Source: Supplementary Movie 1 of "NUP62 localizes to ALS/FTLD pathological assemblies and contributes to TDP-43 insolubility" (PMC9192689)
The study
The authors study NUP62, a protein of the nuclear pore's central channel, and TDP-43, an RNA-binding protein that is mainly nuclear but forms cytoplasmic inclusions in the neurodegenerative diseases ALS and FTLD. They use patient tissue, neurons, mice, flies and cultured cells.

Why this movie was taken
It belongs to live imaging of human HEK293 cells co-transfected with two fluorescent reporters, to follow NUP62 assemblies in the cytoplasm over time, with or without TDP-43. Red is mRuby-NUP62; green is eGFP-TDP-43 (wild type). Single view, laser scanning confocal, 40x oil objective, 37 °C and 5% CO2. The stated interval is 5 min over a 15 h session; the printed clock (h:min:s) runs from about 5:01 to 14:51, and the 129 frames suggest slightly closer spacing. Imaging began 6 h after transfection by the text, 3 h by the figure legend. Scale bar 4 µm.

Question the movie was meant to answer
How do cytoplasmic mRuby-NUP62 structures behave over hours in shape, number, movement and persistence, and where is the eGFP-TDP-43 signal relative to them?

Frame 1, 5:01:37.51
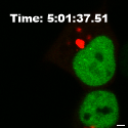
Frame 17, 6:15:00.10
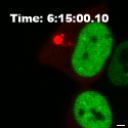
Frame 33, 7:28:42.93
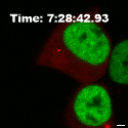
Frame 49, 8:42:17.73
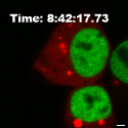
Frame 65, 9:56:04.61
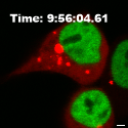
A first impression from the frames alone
The dispersed NUP62 pool rises about fivefold while the sphere stays about 4 µm. Seen: cytoplasm goes from nearly dark to clearly filled, while the sphere has a similar diameter in frames 22, 41, 48, 59 and 65. Established: a one-component condensate at equilibrium should hold its dilute phase near saturation and put added protein into the droplet. Inference: the dispersed protein may be a soluble form (bound to NUP58/NUP54 or import receptors, or modified), exchange may be very slow, or growth may be arrested. Saturated display hides any rise in sphere density, new protein may enter other foci, and focus or cell thickness affects the pool.

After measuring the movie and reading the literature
Dispersed NUP62 climbs while one droplet barely grows
In one cell the NUP62 spread through the cytoplasm brightened about five-fold in five hours while its main droplet, whenever sharply in view, kept nearly the same visible width; that a dispersed pool can rise beside droplets made of several partners is already known.

What cannot be tested comes first: the sphere is saturated, there is one focal plane, and no exchange or binding was measured. The cause of the effect is therefore inferred.

What is seen is clear in one cell. The dispersed mRuby-NUP62 of the upper cell rises from 16 to about 85 grey levels between frames 1 and 66 (r = 0.993) and later levels at 100-110. The background stays black and nuclear TDP-43 is nearly flat. Its main sphere hardly widens: in 32 sharp, unmerged frames half-height diameter goes from 4.32 to 4.58 µm, and apparent volume scales as the pool to the power 0.13 ± 0.06 instead of 1. A simulation with an assumed blur shows that growth to 7 µm would have been detected, and that a five-fold density rise would have widened the profile more than was seen. A two-fold density rise remains possible. So the sphere is nearly, not strictly, constant.

The pool rises in 4 of 4 cells or regions followed from early frames, two in each movie. Steady sphere size is counted in 1 cell only. Several measurements speak against a tidy story. The lower cell's pool reaches 37.5, falls to 24.5 and recovers. Foci multiply in the upper cell by frames 59-66. The sphere leaves view repeatedly. A body without clear TDP-43 enrichment in the right-hand cell enlarges from 17 to 42 pixels, so I no longer claim that TDP-43-free bodies stop growing, although Movie 2's TDP-43-positive inclusion does grow.

The best reading is ordinary in part: a reporter accumulates after transfection, and mRuby matures with a 2.8 h half-time. The remaining point is that the dilute phase is not fixed. That is expected where condensation depends on several partners (PMC8289413). Import receptors shrink or dissolve Nup62 aggregates in related cells (PMC9733332), and worm nucleoporins are mostly soluble (PMC10308366). Slow exchange, denser packing and unseen foci remain rivals.

The source paper reports fusion and dissipation and plots area, shape and TDP-43 content. Fig. 5 and Supplementary Fig. 5 with its legend show no time course of the dispersed pool; some other supplementary pages were not viewed. What is left as new is a within-cell time course for NUP62 in a single cell, a modest new case of a known kind. Unsaturated stacks and FRAP of TDP-43-free spheres would settle the cause.

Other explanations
1. Chromophore maturation: mRuby half-time 2.8 h at 37 °C (PMC2633614; exact variant here unknown). For: timing soon after transfection. Against as sole cause: protein in the sphere should brighten too, although clipping hides it and slow exchange could complicate this. Contributes, 70%; alone explains the mismatch, 15%.
2. Sphere gains density: five-fold at constant size disfavoured by the simulated width (5.32 expected, 4.58 seen), but two-fold allowed and the blur is assumed. Important sink, 20%.
3. Protein enters other foci or out-of-plane spheres: foci do multiply; single plane. Sizeable share, 25%; does not explain a rising dilute level.
4. Slow exchange or arrested growth: no FRAP of TDP-43-free spheres; roundness and the paper's reported fusion argue for liquid. 20%.
5. Focus, thickness or display scaling: against, smooth rise, black background, near-flat nuclear green, different time courses between cells, trend unchanged while the sphere is lost at 33-38 (residuals +1 to +5, SD 2.3). For, the lower cell's dip and the sphere's flicker show plane or shape effects. Main cause of the upper-cell rise, 5%.
Likelihoods overlap because these can act together.

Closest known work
Nearest principle: PMC8289413 (opened): buffering fails in heterotypic condensates; describes Riback et al. 2020, where raising one component in cells raised its free concentration. Same: dilute level rises with expression beside condensates. Differs: modelling and other proteins, not NUP62. Riback 2020 itself not found in searches and not opened.
Nearest protein: PMC9733332 (opened): Nup62-mCherry aggregates in HEK293T shrink or dissolve with import receptors. Differs: fixed cells, receptors overexpressed, no kinetics.
PMC10308366 (opened): FG-Nups, including Nup62, mostly soluble, under 3% in foci; differs by endogenous expression in worms and by arguing for a saturation limit.
PMC2633614 (opened): mRuby maturation 2.8 h.
Left as new: only a within-cell time course for NUP62, pool rising about 5x beside a sphere of nearly unchanged visible width, in one cell.

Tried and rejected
Fixed-radius cytosol masks failed late. Shared focus jitter between Movies 1 and 2: no correlation (rho 0.15, p = 0.25). Dissolution at 33-38 rather than leaving the plane: blurred halo and return suggest plane loss, but not excluded. True dissolution after frame 67: untestable in one plane. Claim that the lower cell plateaus at 34: withdrawn, it dips and recovers. Claim of size limitation by lack of TDP-43: withdrawn. Mass balance of sphere against cytosol: too rough, clipped and assumes cell size.

